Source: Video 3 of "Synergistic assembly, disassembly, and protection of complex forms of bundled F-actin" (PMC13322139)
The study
The authors use purified proteins, and separately Drosophila bristle cells, to study how actin filaments are bundled by two bundling proteins, fascin and espin, and how such bundles respond to Mical (an enzyme that oxidises actin, using NADPH) and cofilin, an actin-binding protein.

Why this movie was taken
It compares three kinds of bundle after Mical and cofilin are added together. There are no cells. Time-lapse TIRF microscopy on coated glass; actin (1 µM, 20% Alexa488-labelled) is shown in yellow, and the other proteins are not labelled. Panels, left to right: actin with 0.2 µM fascin; with 0.2 µM espin; with 0.1 µM of each. All received 5 nM Mical, 100 µM NADPH and 50 nM cofilin. Recording began about 60 s after addition; the printed clock includes this delay and runs from 60 to 177.5 s, 2.5 s per frame. White, blue and cyan arrowheads are the authors' marks for examples of different kinds of event. Scale bars 10 µm.

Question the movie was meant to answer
What happens to each kind of bundle over time with Mical and cofilin present, and do the three panels differ?

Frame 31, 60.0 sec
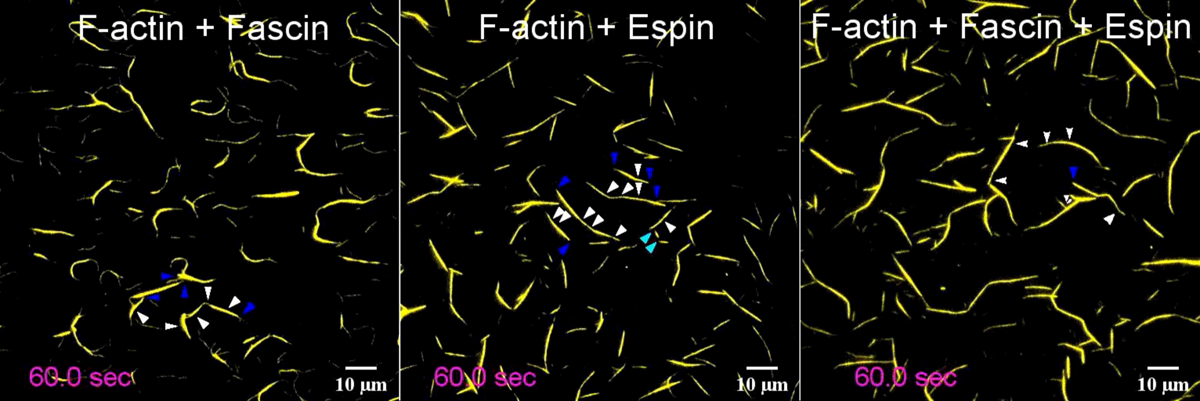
Actin filaments here are held side by side by crosslinkers, and their survival depends on crosslinking outlasting a two-protein attack. From other work, fascin and espin both make tight, parallel bundles like those in bristles. Mical uses NADPH to oxidise two methionines at the contact between actin subunits, which weakens the filament and makes it easier for cofilin to sever [PMC5736627]. The experiment asks whether the choice of crosslinker changes how fast bundles break or shorten, and whether the two together resist better than either alone.

At 60 s, all three mixtures still hold many bundles, seen as bright, thick stretches of labelled actin. Fascin alone leaves many faint, thin, curved filaments or small bundles among fewer bright ones. Espin bundles are mostly short and straight, some with sharp bends, and a few splay or meet at junctions. With both crosslinkers, bundles look longer and more continuous. Mical and cofilin have already acted for about a minute, so early disassembly could contribute. In the paper's recordings with only Mical or only cofilin, though, co-bundles also hold the most actin length at this time, so most of the difference probably comes from bundling itself. The authors' marks lie along shafts and near tips, probably flagging breakage and end loss, but no such event can be seen yet.

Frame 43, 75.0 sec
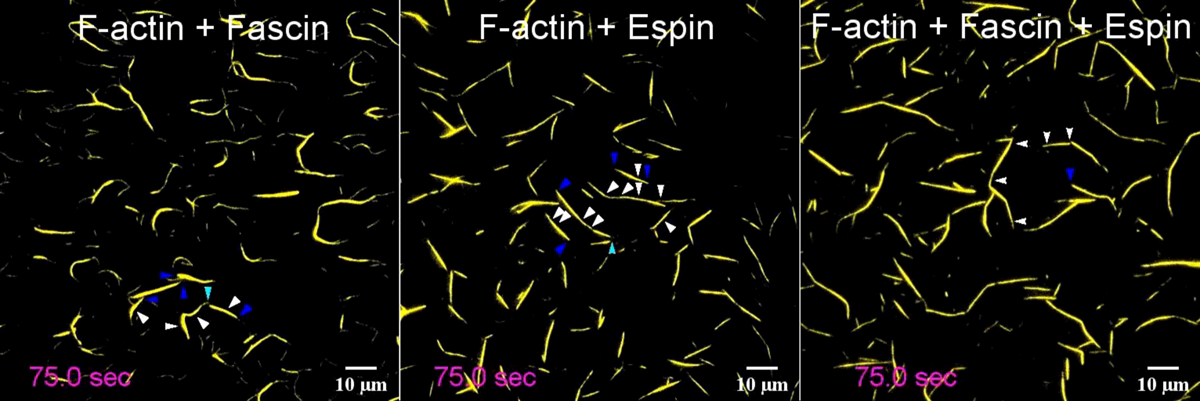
Mical and cofilin are now breaking bundles at weak points, and some of the small pieces are disappearing while most thick shafts persist. The clearest case is with espin: the thin tail of a long bundle loses its end and shortens by a few micrometres, and small fragments just beyond it shrink and fade within about 10 s. The authors' third type of mark follows these pieces and disappears as they do, so it probably flags fragment loss.

Both other mixtures are affected too. In the fascin mixture, a marked junction between two bundle segments thins. With both crosslinkers, a marked arc thins and a faint tail beyond a forked bundle dims, so co-bundling does not give complete protection.

Thin regions probably fail first because few filaments need to be cut there. Fragments may then depolymerise, although some could also drift out of the thin illuminated layer. It is too early to rank the three by rate.

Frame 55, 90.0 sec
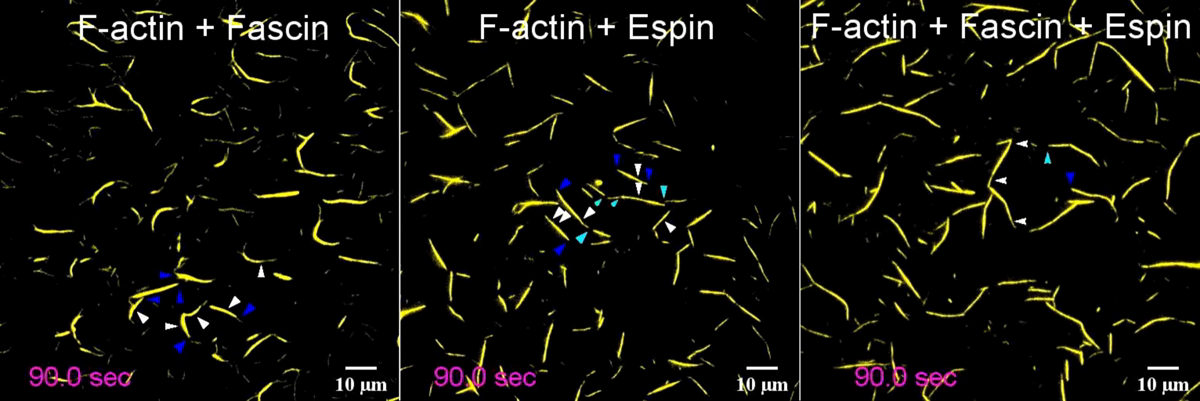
Mical and cofilin are now cutting all the way across bundles, so the loss is no longer confined to tails and small pieces. With espin, one long bundle parts at the thin neck joining its shaft to its distal segment, and a gap is clear by 90 s. A second, thin bundle breaks near one end from about 82 s. The larger daughter pieces stay in place and remain bright, which fits local severing better than detachment of whole bundles.

With both crosslinkers, a thin arc loses its tapered end to a cut at about 80 s. The longest co-bundle, which carries no marks, also parts at two of its bends between about 82 and 90 s, although the marked thick bundles stay continuous. In the fascin mixture the thinned junction has opened, and more faint filaments have faded.

White marks become cyan where breaks appear, so cyan probably flags severing rather than fragment loss, as I suggested earlier. For a bundle to part, neighbouring filaments must be cut at nearly the same place. In fascin bundles, other work finds that a first cofilin cluster displaces fascin and speeds cofilin binding to the next filament, while thicker bundles gain clusters more slowly [PMC10949937]. That would favour cuts through thin stretches. Espin is losing bundle length fastest across the field, by about 9% since 75 s against 2-3% in the other two, but this is one field each.

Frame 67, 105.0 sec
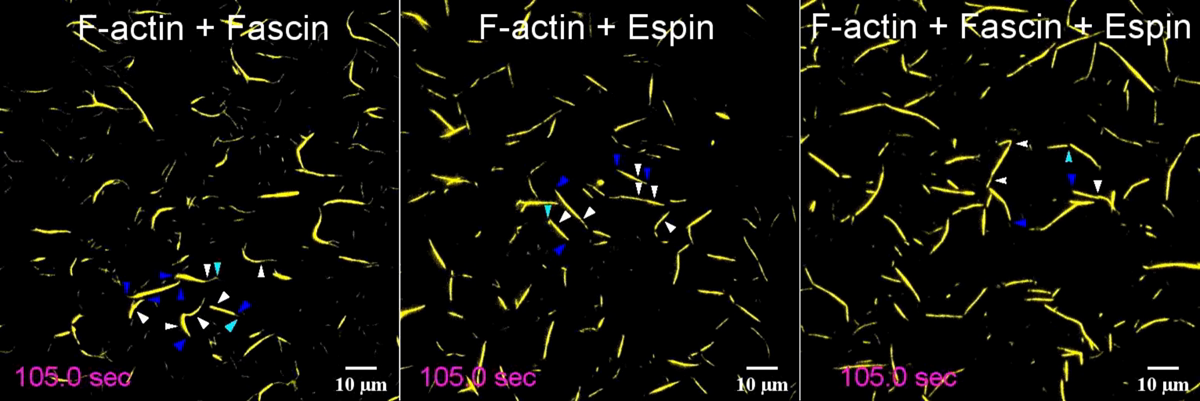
Mical and cofilin are now eroding thin ends in all three mixtures and opening further breaks. With fascin, two bundles have tapered tails that thin and partly fade, one by about 97 s and the other by about 100 s, while their thicker bodies keep nearly their full length. With both crosslinkers, a second, narrow gap appears in the middle of the severed arc at about 100 s. The arc's earlier cut end holds its position, the small detached piece beyond it lingers, and the lower tip of the branched bundle shortens slightly.

With espin, a marked bundle loses its upper tip by about 100 s, the long bundle's shaft tapers, and thin bundles across the field are fading. Total espin bundle length has fallen about 13% since 90 s, against 10% with fascin and 7% with both.

End loss could come from repeated cutting near tips, from subunit loss, or from both. Single oxidised filaments can lose up to 84 subunits per second in other work [PMC5736627], roughly 0.2 µm per second, so fast subunit loss alone could erode tails this quickly. Thick shafts may last because uncut neighbours hold damaged filaments in place.

Cyan also marks eroding tips, so my reading of it as severing alone was too narrow. At the branched bundle, cyan gives way to blue, which perhaps flags the shortened end.

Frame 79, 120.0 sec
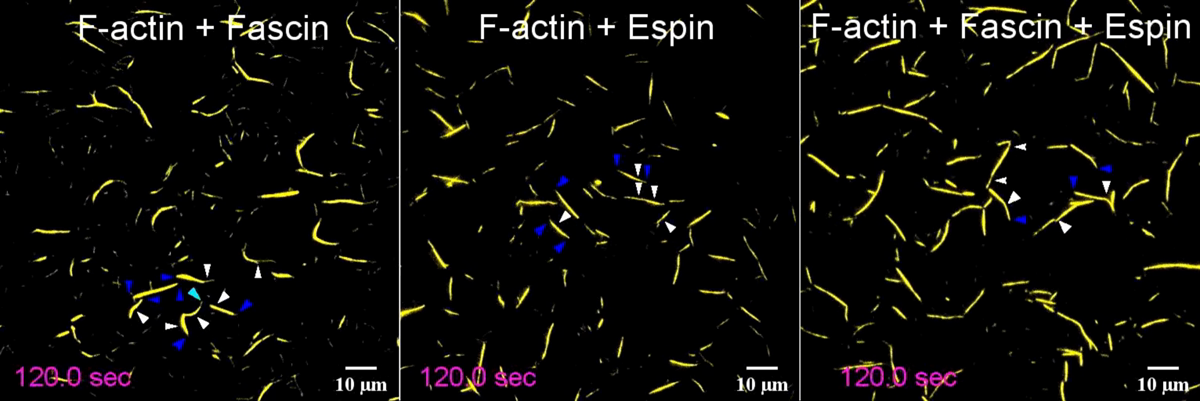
Mical and cofilin are now dismantling espin bundles fastest, while also cutting into a fairly thick bundle held by both crosslinkers. Espin bundles lose about 19% of their total length and a quarter of their actin signal between 105 and 120 s. The long espin shaft sheds its tapered tail at about 110 s, a curved bundle loses its lower arm and shrinks from about 7 to 4 µm, and a thin bundle's outer arm parts. The other two mixtures lose only 4-6% of length, mostly at thin ends.

With both crosslinkers, the lower arm of the forked bundle narrows where its shaft meets the tapered tail, and a narrow gap opens there by about 112 s. The tail then swings and changes shape about this point, which suggests that the stiff shaft has become a hinge. By 120 s the two ends nearly touch again, side by side, so some filaments may still bridge them. The tail's outer few micrometres dim while its tip reaches about as far as before, so it is being thinned rather than shortened.

Co-bundling therefore does not prevent severing, though many long co-bundles remain. Here cyan precedes the gap, then white stays at it, while blue appears at eroding ends. Cyan probably draws attention to a new event, white marks severing, and blue marks end loss.

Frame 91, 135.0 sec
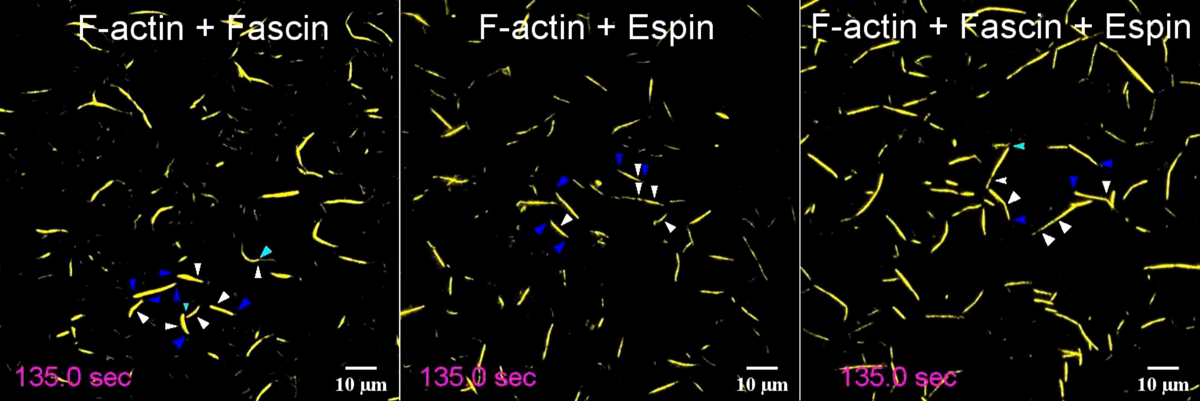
Mical and cofilin are still working at necks and tapered ends, with clear local losses on fascin bundles but the greatest overall loss on espin. In the fascin mixture, one bundle's thin tail breaks up at about 122 to 127 s. A small piece separates just beyond the tip and is nearly gone by 135 s, leaving the thick body blunt and about 2.5 µm shorter. A nearby arc loses its thin tip, then parts from its thicker neighbour at about 132 s. The thin tail of a hooked bundle is marked at its neck but not clearly parted. This supports stepwise cutting near ends, with fragments then depolymerising or diffusing away.

Espin bundles lose another fifth of their length. The thin half of one long bundle breaks into a row of dim beads with a small piece isolated at its end, the marked shaft shortens by about 1 µm, and a curved bundle keeps shrinking. Bundles held by espin therefore seem to be eaten along their length as well as cut at necks.

With both crosslinkers, bundle length falls by about 8%, while many thick shafts persist. The forked bundle's shaft and tail lie in line again and look continuous, so the earlier gap was probably a partial break or the ends have realigned. The tail's tip reaches as far as at 120 s, but more faintly, and it carries a second white mark where I cannot resolve a clear gap.

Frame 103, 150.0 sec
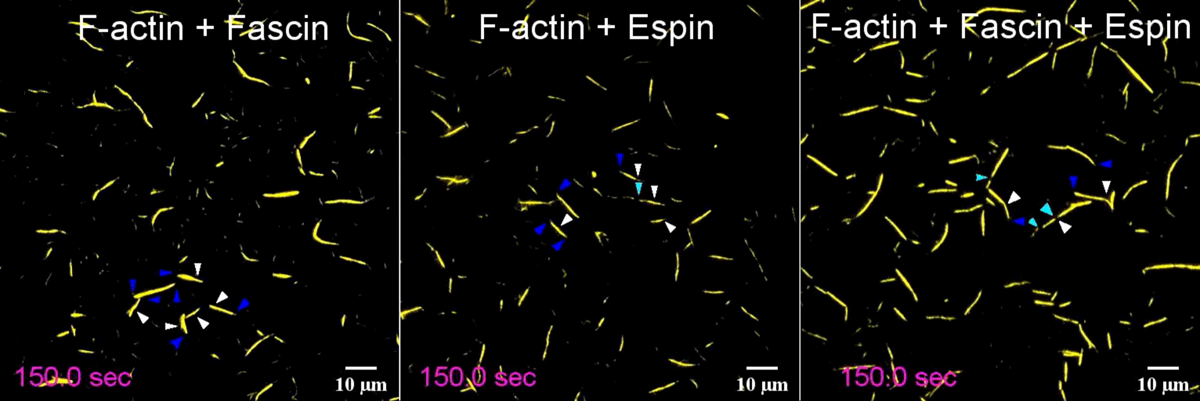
Mical and cofilin are now cutting the same structures repeatedly, so already thinned parts break up in steps. With both crosslinkers, the forked bundle's tail parts near its tip by about 145 s, leaving a faint end piece that is still visible at 150 s. A second gap then separates the remaining few-micrometre piece from the thicker shaft. A neighbouring straight bundle loses contact with the side piece at its upper end, which dims, and a gap opens at its lower neck by about 147 s. Each cut probably leaves thinner stretches and fresh ends, making the next loss easier.

With fascin, the hooked bundle finally sheds its thin tail at about 145 s, and its opposite arm thins and breaks. A shorter, less curved body of about 6 µm remains, so this bundle is trimmed from both sides. The arc and its thick neighbour touch again, which suggests that their break was partial or that the ends have come back together.

With espin, one long bundle divides at a new mark by about 145 to 150 s: its thin half separates from the thicker part and fades. Espin bundles have lost another fifth of their length and about a quarter of their actin signal in 15 s, compared with about 12% of length for fascin and 7% for both. Thick shafts remain in all three, but fewest with espin.

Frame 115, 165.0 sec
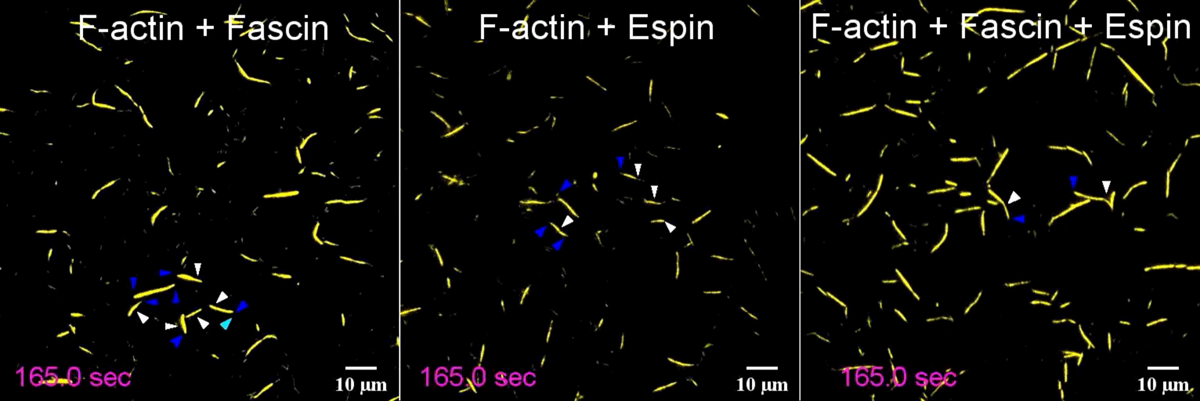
Mical and cofilin are still cutting, and they now sever a co-bundled arc in a new place while espin bundles continue to fade. With both crosslinkers, the thicker half of the arc kinks at about 160 s, and by 165 s it has become two offset pieces. The break falls at a bend, where strain may help cutting. The forked bundle's detached end piece breaks up into faint specks, and its remaining tail shortens by about 2 µm. From about 157 s shaft and tail look continuous again, so the gap between them was probably a partial break or the pieces have realigned. At the straight bundle's lower neck, only a small, faint fragment still fills the gap. Co-bundles lose about 10% of their length here, as large a share as in any earlier interval.

Espin bundles lose about 19% of their length and a quarter of their signal. The thin half of the long bundle is reduced to dim specks, and even marked thick stretches are narrower and dimmer. With fascin, a new mark from about 157 s picks out the end of one short bundle, but loss there is slight, and most thick bundles keep their shape.

The remaining fascin and co-bundled actin may resist because many crosslinked neighbours bridge each cut. Nothing here shows the attack running down. Long bundles remain commonest with both crosslinkers, but they were already longer at 60 s.

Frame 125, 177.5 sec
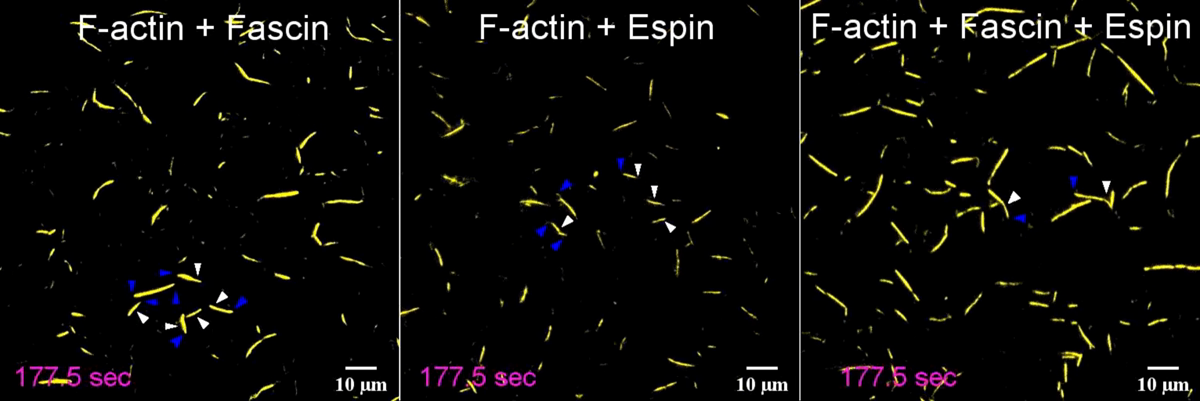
Mical and cofilin keep removing actin in these last 12 s, fastest where espin alone holds the bundle. Espin bundles lose about another 17% of their length, and their surviving shafts are dimmer as well as shorter. In the fascin mixture the marked bundles barely change, and faint fragments flicker as they move in and out of the illuminated layer. With both crosslinkers, the forked bundle's kinked tip is lost by about 170 s, shortening it by about 1 µm. The last fragment at the straight bundle's lower neck disappears, leaving a clean gap, and the pieces of the arc draw farther apart.

Over the whole movie, each bundle type was cut at necks and lost material from its ends, so neither crosslinker, nor the pair, blocks the attack. About 57% of the fascin bundle length seen at 60 s remains, 27% with espin and 58% with both. Thin stretches were lost first in every mixture, which suggests that filament number matters. Yet even the brightest espin stretches kept only about half their signal, against four fifths or more in the other two, so crosslinker identity seems to matter too. Co-bundled actin ends with the most long bundles, but it also started with them, and its fractional loss equals that of fascin. Showing real protection would need repeated fields, plus controls without Mical or cofilin.

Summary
Fascin and espin hold actin filaments side by side, while Mical (using NADPH) oxidises actin and cofilin severs the weakened filaments. At 60 s, after about a minute of attack, all three mixtures still held bundles, longest with both crosslinkers. By 75-90 s, thin tails were shortening, espin bundles were parting at necks, and co-bundles were cut in a thin arc and at bends of the longest bundle. From 90 s to the end, loss continued at ends and necks in all three.

Espin bundles went fastest, losing about a fifth of their length every 15 s from 105 s onward, and those left became dimmer. Fascin lost most faint, curved filaments but kept many short, thick bundles. Co-bundles broke into sizeable pieces that stayed bright. Some gaps closed again, so a bundle can be partly cut and still hold together. Crosslinking probably slows disassembly by bridging cuts, so a bundle parts only when neighbouring filaments are also cut.

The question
Partly answered. All three bundle types break and lose actin, and they do differ. Of the bundle length at 60 s, about 27% remains with espin at 177.5 s, against 57% with fascin and 58% with both. The espin loss stands out even among stretches of similar starting brightness. The pair is not clearly better than fascin by this measure. It does keep more bundles over 10 µm (13 of 24, against 5 of 17 with fascin and none of 15 with espin), but co-bundles started longer. Total crosslinker is 0.2 µM in each panel, so extra crosslinker does not explain the difference. There is one field per mixture and no panel lacks Mical or cofilin, so this is not proof of protection.

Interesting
1. Mical and cofilin seem to cooperate most strongly on espin bundles. In the paper's single-protein recordings over the same clock times, espin bundles keep about 97% of their length with Mical alone and 88% with cofilin alone, yet 27% here. Fascin bundles keep 77%, 81% and 57%, close to two independent effects. Bleaching alone is unlikely to explain the espin loss. Confidence is moderate, as fields and preparations differ. Test: repeat all conditions side by side, with an untreated control.

2. Curved stretches survive less often than straight ones of similar brightness, among the brighter bundles of all three mixtures, and the longest co-bundle broke at its bends. Bending strain may promote severing, but junctions and small movements could contribute, so confidence is low to moderate. Test: compare break positions with curvature, using labelled cofilin.

3. Loss does not slow. The fraction of bundle length lost per second is higher after 120 s than before 90 s in every mixture, rising from about 0.4 to 1.4% per second with espin. Oxidation may build up, or each cut may expose new ends. Confidence is moderate for the trend and low for the cause. Test: pre-oxidise the actin before adding cofilin and see whether the lag disappears.

